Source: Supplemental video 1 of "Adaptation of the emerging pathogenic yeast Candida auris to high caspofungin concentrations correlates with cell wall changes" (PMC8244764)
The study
The authors examine how the pathogenic yeast Candida auris responds to echinocandins, antifungals that block β-1,3-glucan synthase, an enzyme that makes a cell wall polysaccharide. They compare it with Candida albicans using growth, cell wall and gene expression measurements.

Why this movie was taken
It is the C. albicans part of a real-time comparison of the two species. Clinical isolate CL-10432 was filmed in RPMI medium with 2% glucose in microtitre wells at 35°C. Three panels, left to right: "CC" (taken to be the untreated control), caspofungin (CAS) 0.5 mg/L, and CAS 8 mg/L. Images are greyscale transmitted light from a confocal microscope (10x objective, 2x zoom), with no fluorescent marker. One frame every 5 min; the printed clock (hours:minutes) runs from 00:00 to 16:10 h. Scale bar 25 µm in each panel.

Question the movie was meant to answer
How do the growth, shape and arrangement of C. albicans cells change over time without the drug and at each of the two caspofungin concentrations?

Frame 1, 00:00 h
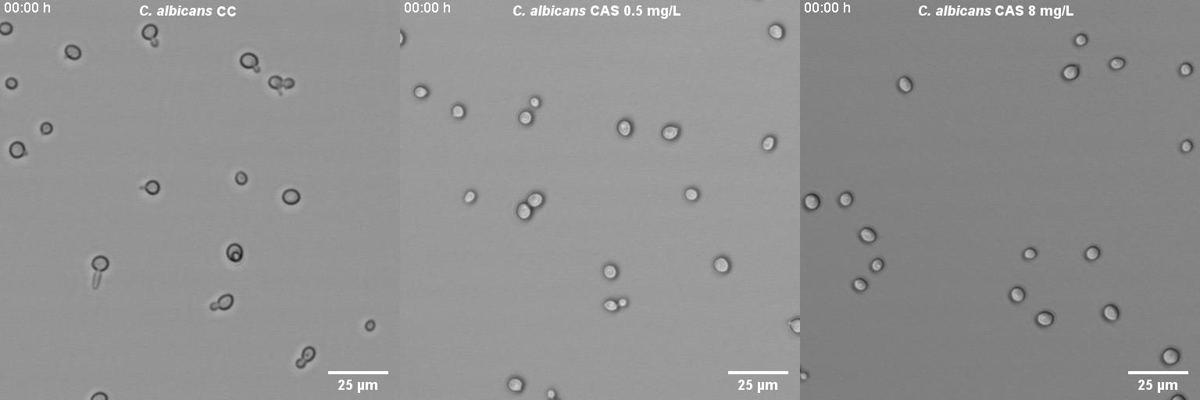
Each *C. albicans* cell is held in shape by a wall that resists turgor: β-1,3-glucan forms much of the load-bearing scaffold, with chitin and an outer mannoprotein layer. To grow, the cell directs secretion, glucan synthase (Fks1) and wall-loosening enzymes to one site, making either a round bud or, when growth stays focused at the tip, a tubular germ tube that becomes a hypha. RPMI near body temperature is known to favour the filamentous route. Caspofungin blocks glucan synthesis, so it should hit hardest where new wall is being laid down. In other work, *C. albicans* often lyses under echinocandins, yet some isolates regrow at high doses, partly through extra chitin; comparing 0.5 with 8 mg/L could expose such an effect.

At the first frame the cells are sparse, mostly separate yeasts. Untreated cells have already begun polarised growth: several carry small buds or protrusions, and one has extended a narrow, parallel-sided outgrowth about as long as its mother is wide, probably a germ tube. At 0.5 mg/L a few cells are budded or paired; at 8 mg/L nearly all are single and unbudded. Early drug action before filming could explain this, but so could differences in setup time or sampling. Cells in all three conditions look intact, although outline alone cannot establish viability.

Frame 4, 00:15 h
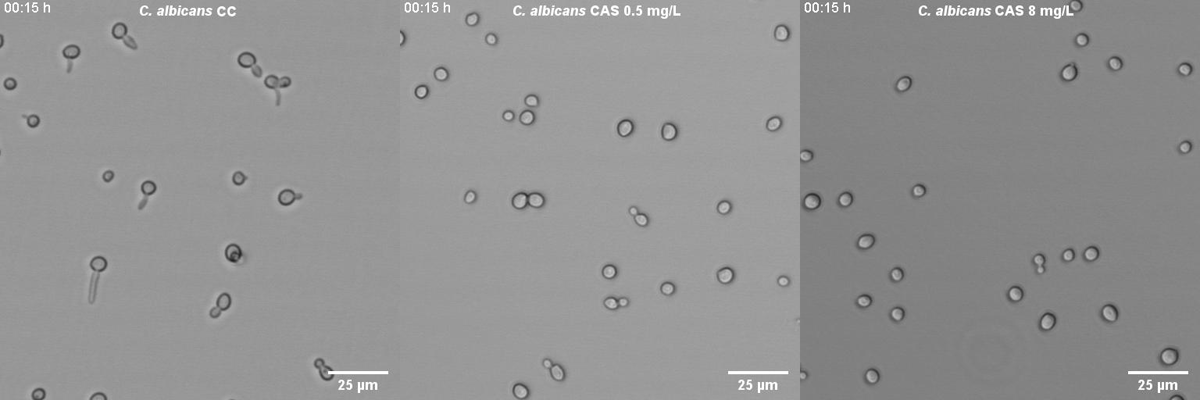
Untreated cells are committing to polarised growth: the outgrowth seen earlier has lengthened from about 7 to 13 µm while staying narrow and parallel-sided, which strengthens its reading as a germ tube. Several neighbours that had only nubs now carry projections of roughly 5-6 µm, while their mother cells barely enlarge. Secretion and wall assembly are therefore probably concentrated at the tips, at about 0.4 µm/min. Some projections look pinched at the neck and could become pseudohyphae instead; a few cells have still not sprouted.

At both caspofungin doses, the cells that can be followed make no comparable tube, and existing buds at 0.5 mg/L scarcely grow. This fits glucan synthase block stalling new wall growth, although 15 minutes is short and a setup delay remains possible. Extra cells, including a budded one at 8 mg/L, drifted or settled into view, so rising counts are not division. No lysis is evident.

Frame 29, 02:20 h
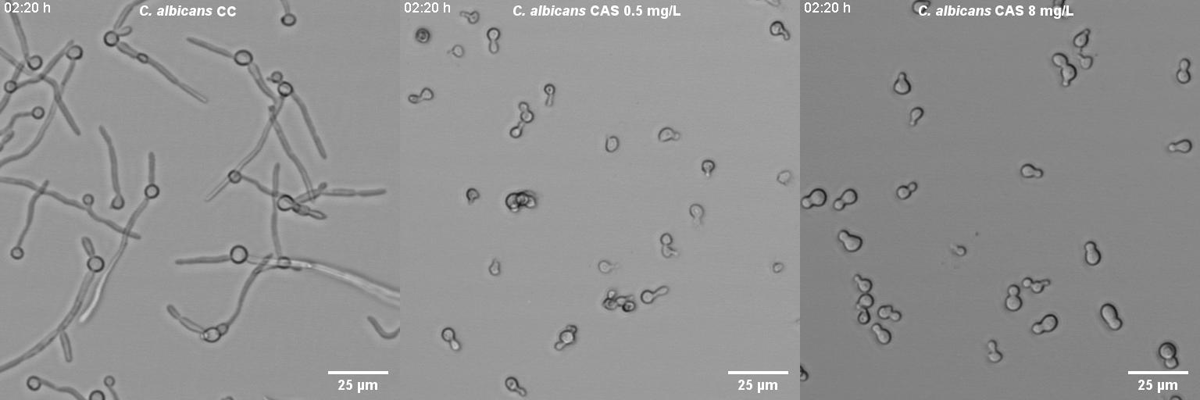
Untreated cells have turned tip growth into true-looking hyphae. The germ tube that was 13 µm long reaches about 58 µm by 01:50 and leaves the field by about 02:00, averaging about 0.46 µm/min, so delivery of wall material to its tip stayed nearly steady. Growth sites also multiply: from about 01:05 several mother cells send out a second tube, often opposite the first, and from about 01:45 this same hypha grows a side branch midway along its length. A few outgrowths are pinched where segments meet and look pseudohyphal instead.

At 0.5 mg/L, cells start outgrowths but fail there: by 00:35 one has become a pale ghost with material spilling from its projection, and several more fade by 01:20, mostly with short projections. This looks like lysis where glucan-poor new wall meets turgor. Survivors make short outgrowths that mostly stall.

At 8 mg/L, most cells bud late, after about 01:00, and form broad, stubby buds but no hyphae. Nearly all keep their contrast, but one cell shrinks and sheds debris at 02:05 and a second pales at 02:20 while its bud is projecting. Fewer early losses could reflect compensatory chitin or simply the later start. Caspofungin thus delays and deforms growth rather than stopping it.

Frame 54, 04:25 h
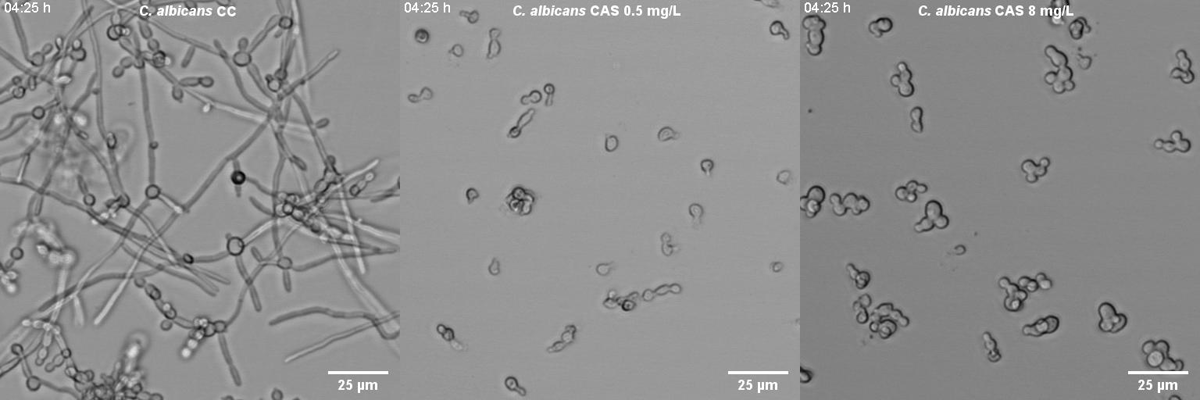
Untreated cells are building an early mycelium: hyphae keep extending, and measurable tips add roughly 0.3-0.6 µm/min. From about 02:40, their older segments also bear more side branches and oval, yeast-like lateral cells, usually well behind the tip. Growth sites have therefore reopened in subapical compartments, probably near septa, while the tips continue; in other work, subapical compartments are arrested in G1 until lateral yeast cells emerge (PMC8139900). Some mothers make pinched chains, so pseudohyphae and hyphae grow side by side. Blurred masses suggest that growth is also rising off the well floor.

At 0.5 mg/L the ghosts stay inert and a few more cells pale, but a minority, including one short chain, add swollen, elongated segments.

At 8 mg/L most cells bud again, converting pairs into clusters of roughly three to six rounded cells that stay attached; only a few look damaged. The later start alone now explains their survival poorly. This resembles paradoxical growth, with compensatory chitin perhaps supporting the wall and hindering separation, though neither is measured here.

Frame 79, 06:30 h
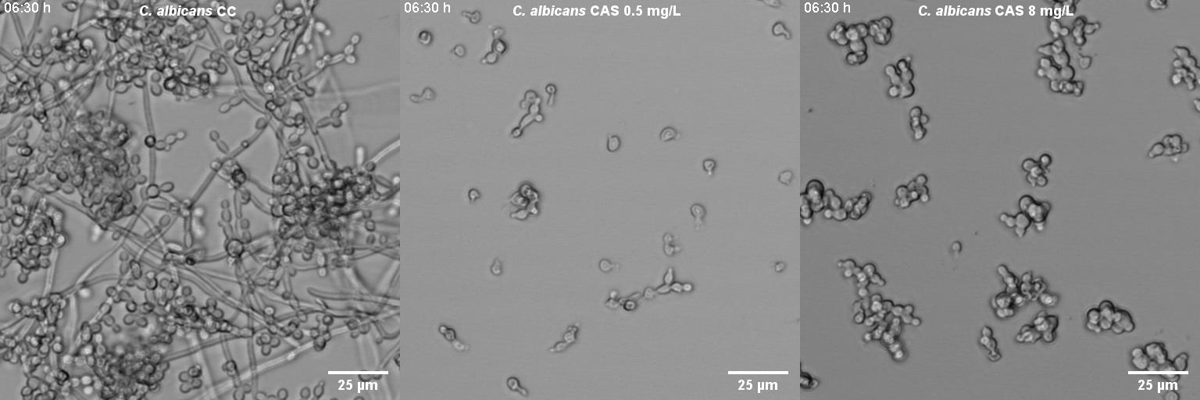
Untreated cells now add biomass mainly by yeast-like budding on a hyphal scaffold. One followed tip still advances at roughly 0.5 µm/min until about 05:05, so tip growth had not simply stopped. Meanwhile, oval cells from mothers, pinched chains and older hyphal segments bud repeatedly, and compact clusters crowd the hyphae by 06:30. Each daughter can bud, so cell number can multiply, whereas a tip only extends. The trigger is unknown; accumulating farnesol or medium changes are possible. Cells growing above the focal plane may exaggerate the apparent rise.

At 0.5 mg/L most ghosts remain inert, but the surviving chain branches and a few other survivors add cells. This minority evidently retains enough wall function to bud slowly.

At 8 mg/L many groups enlarge to roughly six to fifteen attached cells, while a few lag; none forms hyphae. Sustained budding strengthens the paradoxical-growth reading, with failed separation probably keeping daughters together. Chitin compensation remains unmeasured.

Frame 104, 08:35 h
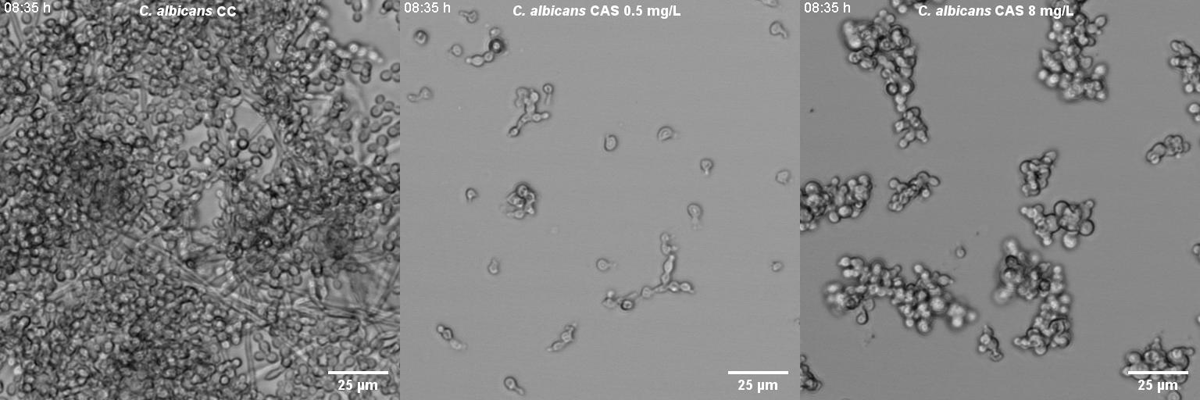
Untreated cells are turning the open hyphal network into a nearly confluent, layered mat, mainly by yeast-form budding. Oval cells fill most gaps by about 07:55 and bury many, though not all, of the hyphae by 08:35. Growth is uneven: the round mother cell of one hypha, still exposed in a gap, keeps the same lateral bud with little enlargement from 06:30 until at least 08:10, so some early cells are probably quiescent while their neighbours multiply.

At 0.5 mg/L, most ghosts stay unchanged. The surviving chain lengthens its side branch by roughly 6 µm, and a few small groups add cells, so regrowth remains slow and confined to few lineages.

At 8 mg/L, many clusters still add rounded cells and spread out of focus, though some barely enlarge. Part of the gain is not division: a cluster drifts in near 07:05-07:15 and joins a larger one. Another turns and moves away as a unit after 07:25. Its cells therefore hold to each other more firmly than to the well. Failed separation could explain this within a lineage, but the joining of two separate clusters suggests that adhesion also contributes.

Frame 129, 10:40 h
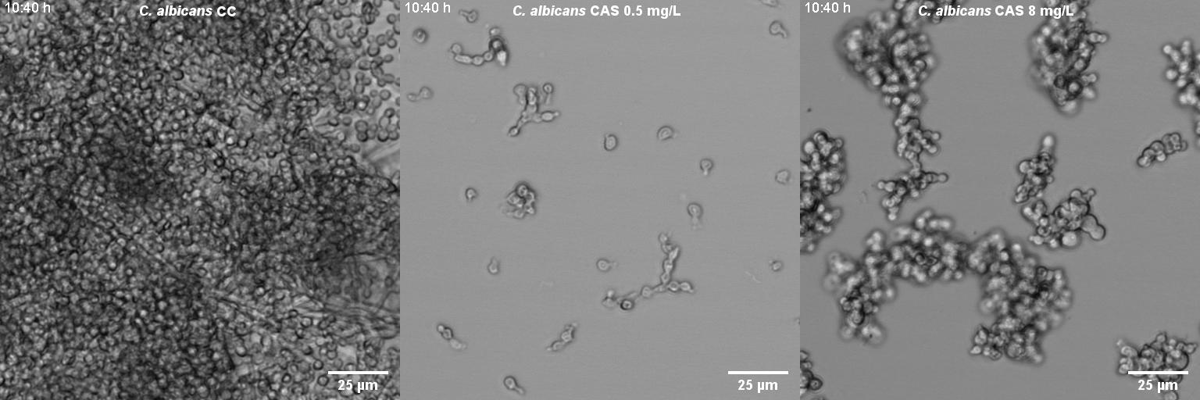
Untreated cells have closed the last large gap in the mat by about 10:00 and now mostly thicken it. Overlapping yeast-form cells darken the layer and hide most hyphae, although a looser patch of separate cells remains at one edge. Layering makes further division hard to count, so any slowing from nutrient or oxygen limitation cannot be judged.

At 0.5 mg/L, the few surviving lineages now diverge. The branched chain enlarges its terminal cell until about 10:00, then its swollen middle cell collapses and wrinkles abruptly at 10:15, probably because weak wall gave way, and the chain adds nothing more. Two other groups still bud: one adds new cells at both ends and gains about a quarter in outlined area, although its elongated end cell turns mottled from 10:20, and the more compact one gains less. Past survival therefore does not secure sustained proliferation, and regrowth and failure occur side by side.

At 8 mg/L, most clusters keep budding into thick, out-of-focus masses without hyphae. By 10:00-10:40 neighbouring clusters meet and form bridges, helped by shifting as well as growth, so larger aggregates no longer represent single lineages. A few lag. The widening dose inversion supports paradoxical growth, with its chitin basis still unmeasured.

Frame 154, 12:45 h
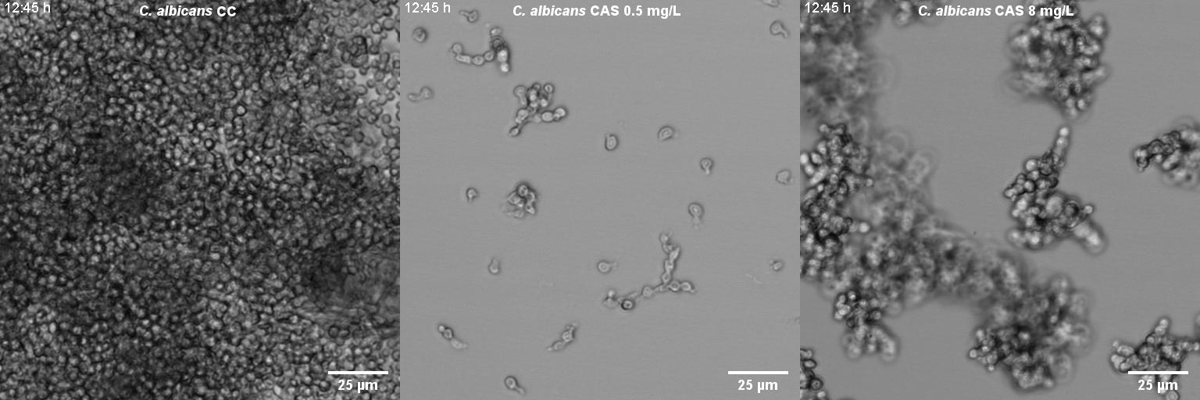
At 8 mg/L, growing clusters are linking into aggregates that hold together better than they hold the well. By about 11:00 a chain of cells bridges the upper cluster to the mass below; from 11:20 the upper end blurs first, then most of the bridge by 12:05, with little further change. The joined mass probably lifts or tilts away from the floor, pushed by crowded budding or freed by weak adhesion; its broad pale rings are defocused cells, not swelling or lysis. In-focus clusters also become denser, and one nearly meets its neighbour through a projecting column of cells. A cluster moving in from the edge overlaps a small lagging group, so that gain is not division.

At 0.5 mg/L, the compact branched survivor adds several rounded cells, filling in between its branches. A second group adds one bud by about 11:25, while its older, paler cells no longer grow. The collapsed chain and the ghosts stay essentially unchanged, so growth continues only where a few cells still bud.

Untreated yeast-form cells bury nearly all the remaining hyphae and encroach on the loose edge patch, where continued biomass gain remains detectable.

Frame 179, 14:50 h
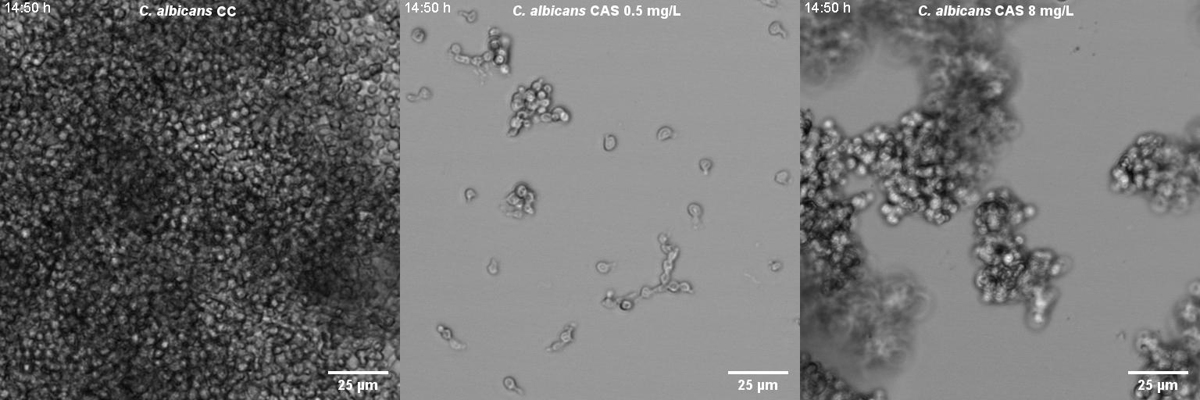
At 8 mg/L, the aggregates are behaving as loosely anchored three-dimensional bodies, so occupied area no longer tracks growth. The joined mass blurs strongly by 13:50 and withdraws toward the neighbouring edge group by 14:30, supporting the earlier lift-off reading; the clear floor it leaves reflects detachment, not lysis. Meanwhile the upper cluster extends down to the one below by about 13:25. Between 14:30 and 14:50 it swings across to the edge group, while the lower cluster also changes shape. Cells that return to focus are still rounded, clumped and without hyphae. Cell-cell cohesion thus outlasts attachment to the well, probably through incomplete separation plus adhesion, with crowding or fluid movement supplying the force. Budding probably continues, but movement obscures its rate.

At 0.5 mg/L, the compact branched survivor fills in with several more rounded cells. In a second group, one chain cell wrinkles and leaves debris beside it at 13:25, which looks like lysis, while cells on its other arm still bud. The collapsed chain and ghosts barely change. Late lysis within a growing lineage shows that its walls remain fragile, and regrowth stays restricted to rare lineages.

Untreated yeast-form cells close most of the loose edge patch, showing that local filling continues even though layering hides the overall division rate.

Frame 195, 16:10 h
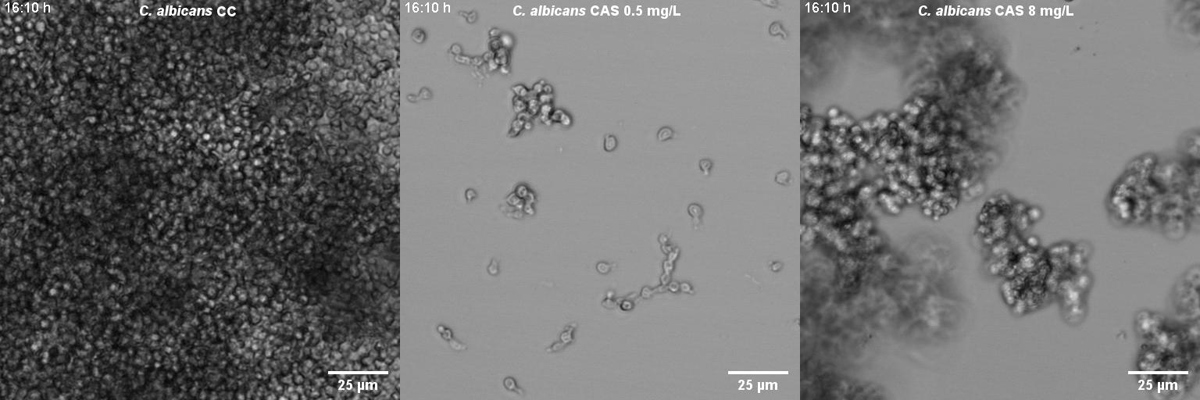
At 8 mg/L, the rounded *C. albicans* cells remain bound in mobile aggregates. The edge group, the cluster that swung onto it and the mass below all blur together at about 15:20 and sharpen together at 15:50, while separate clusters nearby stay in focus. These three parts therefore tilt or bob as one joined body rather than lysing. The free cluster beside them broadens as its side lobe swings outward, and the blurred mass spreads further over clear floor. Rearrangement explains much of this, so added budding cannot be measured. No hyphae emerge.

At 0.5 mg/L, the ghosts, single cells and collapsed chain barely change. The compact survivor still enlarges a few rounded buds and gains about 6% in outlined area, so its growth is slow but not over; survival has not become general regrowth.

Untreated yeast-form cells keep the mat confluent, and it transmits steadily less light, so it probably still thickens although divisions cannot be counted.

By 16 h, untreated cells have gone from hyphae to a yeast-rich mat, 0.5 mg/L has left mostly ghosts, and 8 mg/L has allowed clumped budding. This inversion fits paradoxical growth, but one field per dose and no chitin or viability measurement leave its cause open.

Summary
*C. albicans* grows by inserting new wall at chosen sites against turgor, and caspofungin blocks synthesis of the β-1,3-glucan that those sites need.

Untreated cells were already sprouting at 00:00. A followed hypha extended at about 0.46 µm/min until it left the field near 02:00; other tips ranged from roughly 0.3 to 0.6 µm/min. Second tubes arose from about 01:05, side branches from about 01:45, and lateral yeast-form cells spread from about 02:40. From about 05:00 the cells grew mainly by budding, burying many hyphae by 08:35 and closing the last large gap by about 10:00. The mat kept darkening to the end, so it probably went on thickening.

At 0.5 mg/L, cells started short outgrowths, and many became pale ghosts between 00:35 and 02:20, probably by lysis at weak new wall. Three lineages regrew slowly. One stopped when a swollen cell collapsed at 10:15, another lost a cell with debris at 13:25 while still budding, and a compact one kept adding cells to the end.

At 8 mg/L, cells budded late, after about 01:00; two lysed by 02:20 but most kept their contrast. They formed attached clusters by 04:25 and large aggregates by 10:40, without hyphae. From about 11:20 parts of these aggregates blurred, shifted and probably lifted off the floor, so later area changes do not measure division.

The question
The movie answers clearly for form and arrangement, and partly for growth. Untreated cells change from yeasts to hyphae (02:20), then to a dense yeast-rich mat (08:35, 12:45). At 0.5 mg/L, cells stay scattered, mostly as ghosts or stalled short forms, with a few small branched groups (02:20 to 16:10). At 8 mg/L, broad-budded cells become cohesive clumps of rounded cells (02:20, 08:35), then mobile aggregates (12:45, 16:10). From a similar start, cells covered nearly all of the control field, a little under half at 8 mg/L and about a tenth at 0.5 mg/L by 10:40, so growth ranks control, then 8, then 0.5 mg/L. Layering, drift and defocus prevent late growth rates, viability is unmeasured, and one field per condition shows no replication. The comparison with *C. auris* lies outside this movie.

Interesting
1. The higher dose allows more growth. This resembles paradoxical growth, which in other *C. albicans* strains needs the PKC and calcineurin stress pathways (PMC12450983); extra chitin can rescue echinocandin-treated cells (PMC2271054). I am confident of the inversion in these fields, but only moderately of its cause. Test: replicate wells across doses with viability and chitin stains, chitin synthase or calcineurin inhibition, and regrown cells retested for heritable resistance.

2. Drug-exposed daughters stay together, and at 8 mg/L whole aggregates move as units and separate clusters join. Failed septum separation, adhesion or both could cause this: a *C. tropicalis* study ties echinocandin-induced aggregates to incomplete division there, but describes aggregation in *C. albicans* as adhesin-dependent (PMC12140413). The cohesion is clear; the mechanism is a guess. Test: septum staining, chitinase treatment, separation-gene expression and adhesin mutants.

3. Untreated cells shift from hyphal extension to yeast-form budding while some tips still advance. Farnesol, which can induce lateral yeast cells (PMC8139900), or nutrient or pH changes could trigger it. I am confident of the shift, not of its trigger. Test: fresh-medium perfusion, different inoculum densities, added farnesol and hypha-specific reporters.

